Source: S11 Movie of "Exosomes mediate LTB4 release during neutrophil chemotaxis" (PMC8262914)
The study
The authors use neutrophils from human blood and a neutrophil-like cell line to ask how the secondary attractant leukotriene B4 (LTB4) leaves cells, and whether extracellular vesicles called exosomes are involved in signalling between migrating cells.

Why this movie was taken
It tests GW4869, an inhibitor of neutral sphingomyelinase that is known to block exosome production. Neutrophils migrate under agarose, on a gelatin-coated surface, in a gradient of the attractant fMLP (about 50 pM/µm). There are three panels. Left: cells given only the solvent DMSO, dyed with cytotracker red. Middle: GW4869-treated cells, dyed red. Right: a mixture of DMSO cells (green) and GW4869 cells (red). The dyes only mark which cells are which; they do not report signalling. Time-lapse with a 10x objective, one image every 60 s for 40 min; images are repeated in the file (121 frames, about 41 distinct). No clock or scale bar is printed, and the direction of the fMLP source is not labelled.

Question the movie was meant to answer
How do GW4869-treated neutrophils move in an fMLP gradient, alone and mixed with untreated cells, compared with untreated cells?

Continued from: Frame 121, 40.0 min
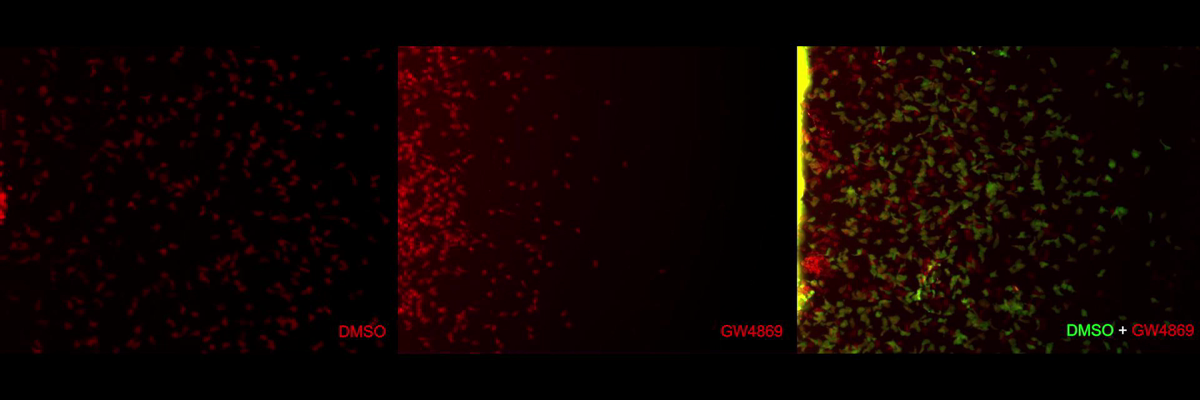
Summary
Neutrophils sense fMLP through formyl peptide receptors, push out an actin-rich front and retract the rear. In earlier work they also release LTB4 in exosomes, which recruits cells behind them and acts back on the releasing cell (PMC4711796), sharpening polarity and persistence (PMC12922757).

DMSO neutrophils alone were already dispersed at 0 min, covered a body length or more each minute, mostly outward, and by 29–40 min spread from the well across most of the field. GW4869 cells alone entered the under-agarose space in large numbers, but most slowed into a dense, nearly motionless band by the well. A sparse fringe crept on, and a few scouts crawled nearly as fast as DMSO cells; the original leader faded into the dim margin around 33–34 min, so the scout seen later is another cell.

In the mixture, both groups spread. GW4869 cells away from the well-edge cluster moved in steps like those of DMSO cells, lay among forward DMSO cells from about 16–18 min, and by 29–40 min were nearly as widely spread. One cluster persisted at the well edge. Cells gathered repeatedly around one fixed speck, GW4869 cells first (2–9 min), then DMSO cells, notably at 20 min and from about 31 to 38 min.

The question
Largely answered for this one recording. Alone, GW4869 neutrophils still tend to move outward but mostly crawl slowly: about half the band cells stay within a small fraction of a body length per minute late in the movie, and fringe cells commonly move half a length or so, while DMSO cells move more than one. The defect is therefore in moving onward, with slow crawling in the majority, not lost fMLP sensing.

Mixed with DMSO cells, treated cells regain DMSO-like steps and spread: at 29–40 min roughly 20–28% lie in the outer half of the field, against 25–33% of DMSO cells. This supports substantial rescue by untreated neighbours, incomplete because the edge cluster stays. Neutrophils given MK886, a leukotriene-synthesis blocker, show similarly small steps when alone in the companion movie, which fits loss of LTB4 signalling. The movie shows neither exosomes nor LTB4; unequal starting distributions, changing brightness and dye overlap limit exact counts. The rescue makes a fixed toxic effect less likely, but does not identify the signal.

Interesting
1. GW4869 cells alone separate into a slow band and a sparse, moving fringe, clearest at 29 and 40 min. A minority may resist the drug or need less LTB4 feedback. The split is fairly certain, its cause unknown. In earlier work, blocking exosome release reduced directionality and distance without changing speed (PMC4711796), so the slowing here is unexpected and may include another drug effect. Track every cell, then add LTB4 or purified exosomes, or block the LTB4 receptor BLT1 in control cells.

2. Cells repeatedly gather at the same fixed speck (2–9, 14, 20–26 and 31–38 min), along the same line, then leave. An adhesive object could trap passers-by; damaged material might also trigger short LTB4 pulses that end by signal loss or receptor desensitisation. Recurrence is certain, signalling a guess, and the early gathering of treated cells favours the object itself. Laser-damage single cells with and without BLT1 antagonist, and compare inert adhesive obstacles.

3. A few far-forward DMSO cells in the mixture stall while cells behind them advance (12–24 min). They may lack neighbours' LTB4, or meet fMLP high enough to saturate receptors. Confidence is low because few cells are involved. Vary cell density and fMLP concentration separately while measuring persistence.

